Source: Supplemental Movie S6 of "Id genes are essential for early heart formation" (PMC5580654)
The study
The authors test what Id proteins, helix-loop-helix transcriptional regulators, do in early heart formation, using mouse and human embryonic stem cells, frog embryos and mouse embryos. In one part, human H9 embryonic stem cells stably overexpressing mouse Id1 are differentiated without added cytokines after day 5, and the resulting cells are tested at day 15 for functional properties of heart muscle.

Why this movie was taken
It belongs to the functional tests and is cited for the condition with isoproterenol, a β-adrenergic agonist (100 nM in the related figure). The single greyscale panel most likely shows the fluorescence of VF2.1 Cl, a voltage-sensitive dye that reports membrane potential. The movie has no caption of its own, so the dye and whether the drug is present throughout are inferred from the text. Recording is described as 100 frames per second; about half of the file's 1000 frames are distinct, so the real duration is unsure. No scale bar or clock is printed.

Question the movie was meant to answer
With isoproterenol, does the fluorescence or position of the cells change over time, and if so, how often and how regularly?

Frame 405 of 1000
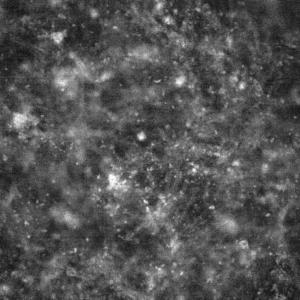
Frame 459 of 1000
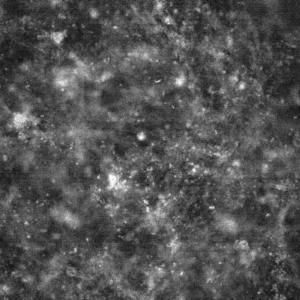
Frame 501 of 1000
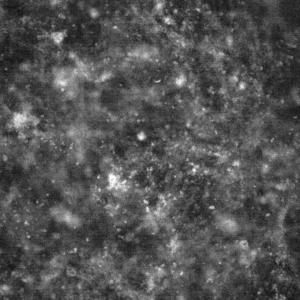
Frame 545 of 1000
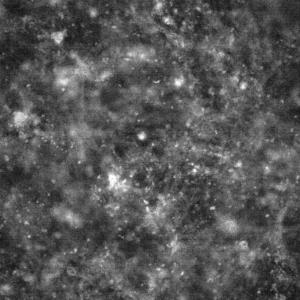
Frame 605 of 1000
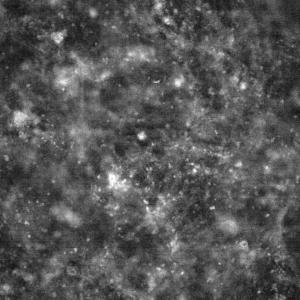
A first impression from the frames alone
Excitation takes a different route for three consecutive beats, and the pull turns with it. Seen: the beats near frames 418, 477 and 536 cross the field more directly from the lateral-cluster side. All other beats examined enter obliquely from one corner. The central cells' path of pull turns by several degrees in the same three beats, so an optical signal and a mechanical signal agree. The first turned beat ends the longest interval (61-62 frames), and the episode reverses by the beat near 596. Known: coupled cardiac sheets can switch leading pacemaker sites, and β-adrenergic drive shifts the leading site in sinus tissue. Inference: a second pacemaker outside the view led for three beats, or a transient conduction delay outside the view rerouted the same impulse. A group of competing pacemakers would be a richer functional property than beating alone.

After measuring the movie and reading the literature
Heartbeat wave briefly switches direction in cultured cells
In one recording of a sheet of human stem-cell-derived heart cells, 3 consecutive beats out of 18 crossed the field from a direction turned by about 18 degrees and the cells' pull turned with them, after which the usual direction returned; the cause lies outside the view and was not tested, though a brief change of the leading cells is the likeliest reading.

The movie shows a sheet of human stem-cell-derived heart cells in which each beat sweeps across the field as a wave of dye brightness, and the tissue pulls. In 15 of 18 beats the wave enters obliquely from the lower left. In 3 consecutive beats, at frames 418, 477 and 536, it enters more directly from the left, and the beat at 595 is back to the usual direction.

The change is real. The test the first reader set as refuting, beat-by-beat maps after motion correction, gives -31.9 +/- 1.7 degrees for the 15 beats and -14.7, -12.3 and -14.6 for the 3, with no overlap. Motion alone explains little of the brightness swing, and unturned beats at similar sampling moments keep the usual direction. The tissue's own movement turns by 9-10 degrees in the same 3 beats and by less than 1 degree in 14 others. Three measurements are less tidy: in the top half of the field alone the two groups overlap, the beat after the episode keeps a 2.4 degree turn in its motion, and the method under-reads an injected turn in the control movie, so the angles are approximate.

The cause was not tested. No starting point of the wave is in view and the fronts are too flat to locate one. A brief change of leading pacemaker region is the likeliest reading, at about 60%. The two handovers end the two longest of 17 intervals, whereas a single slower path should lengthen one and shorten the other. This rests on two events noticed afterwards; one ordinary beat follows an interval that stands out from its neighbours almost as much as the return does, and across all beats interval and direction change are not significantly related. A detour of the same impulse stays at about 30%.

None of the 30 beats measured in the other three movies turned, and an 18 degree turn injected into the voltage and calcium controls was detected. The control voltage movie shows no match to this field, so nothing can be said about isoproterenol.

The source paper plots traces and rates only (Fig. 3), and the passages found do not mention wave direction. Its supplementary text was not available. The nearest known work is PMC8920264, which maps pacemaker translocations in human ES-derived monolayers; mouse cultures show direction changes favouring long intervals, and contraction direction varies with the paced site in human sheets. What is left is one clean example in which wave and pull turn together.

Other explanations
1) Same pacemaker, different path outside the view (local delay or block), about 30%. Seen against it: one added delay should lengthen the entry interval and shorten the return one, but both were long (61.6, 60.05). Not excluded: rate drift (SD 2.5 frames) can hide a 1-3 frame delay, and corner arrivals change by only about 0.3-0.8 frame.
2) Route set directly by cycle length, under 5%. Seen against: intervals 59.6 and 58.4 gave normal beats, 59.4 and 58.4 turned beats.
3) Motion leakage, sampling phase, stage shift or splicing, under 2%. Tested and rejected: checks.
4) Fusion of two wavefronts outside the view, about 5%. No collision line is visible in the delay maps; fusion would itself need two sources.
5) Isoproterenol as cause: untested. One recording, control is another field.

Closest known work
NEAREST: PMC8920264 (opened, passages read): human ES-derived cardiomyocyte monolayers show pacemaker translocations between corners of an electrode array, with stable periods counted in beats. Same: human ES-derived sheet, abrupt change lasting a number of beats. Differs: there the early region was mapped; here it is out of view and tissue motion is measured too.
PMC9541716 (opened, passages read): murine cultures; the slowness vector changes abruptly, read as a changing origin, and longer inter-beat intervals go with larger changes (rho 0.169). Same measure and same tendency; differs in species. In our movie the correlation is not significant.
PMC9135279 (opened, passages read): software for detecting such translocations in hESC-CM.
PMC4452796 (opened, passages read): rat monolayers with several initiation sites; 100 nM isoproterenol tended to reduce their number on two of three substrates, which does not support the drug promoting switches.
PMC7511828 (opened, passages read): in hiPSC-CM sheets contraction direction varies with the paced site. Same link of pull to wave; differs: imposed by pacing.
Left as new: one spontaneous example with wave and pull turning on the same 3 beats.

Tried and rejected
Circular-wave source fits ran to infinity. The first displacement script failed and was replaced by a check. Template delay maps kept sampling-phase residues in some normal beats (758.7), so half-rise and sigmoid maps were used for angles. Interval against direction change across all beats: not significant. Interval excess over neighbours: an ordinary beat nearly equals the return beat. Top half of the field alone: turned and normal beats overlap. Matching the S5 field to S6: no match. The method under-reads an injected turn in S5 (12 of 18 deg), so angle sizes are approximate.

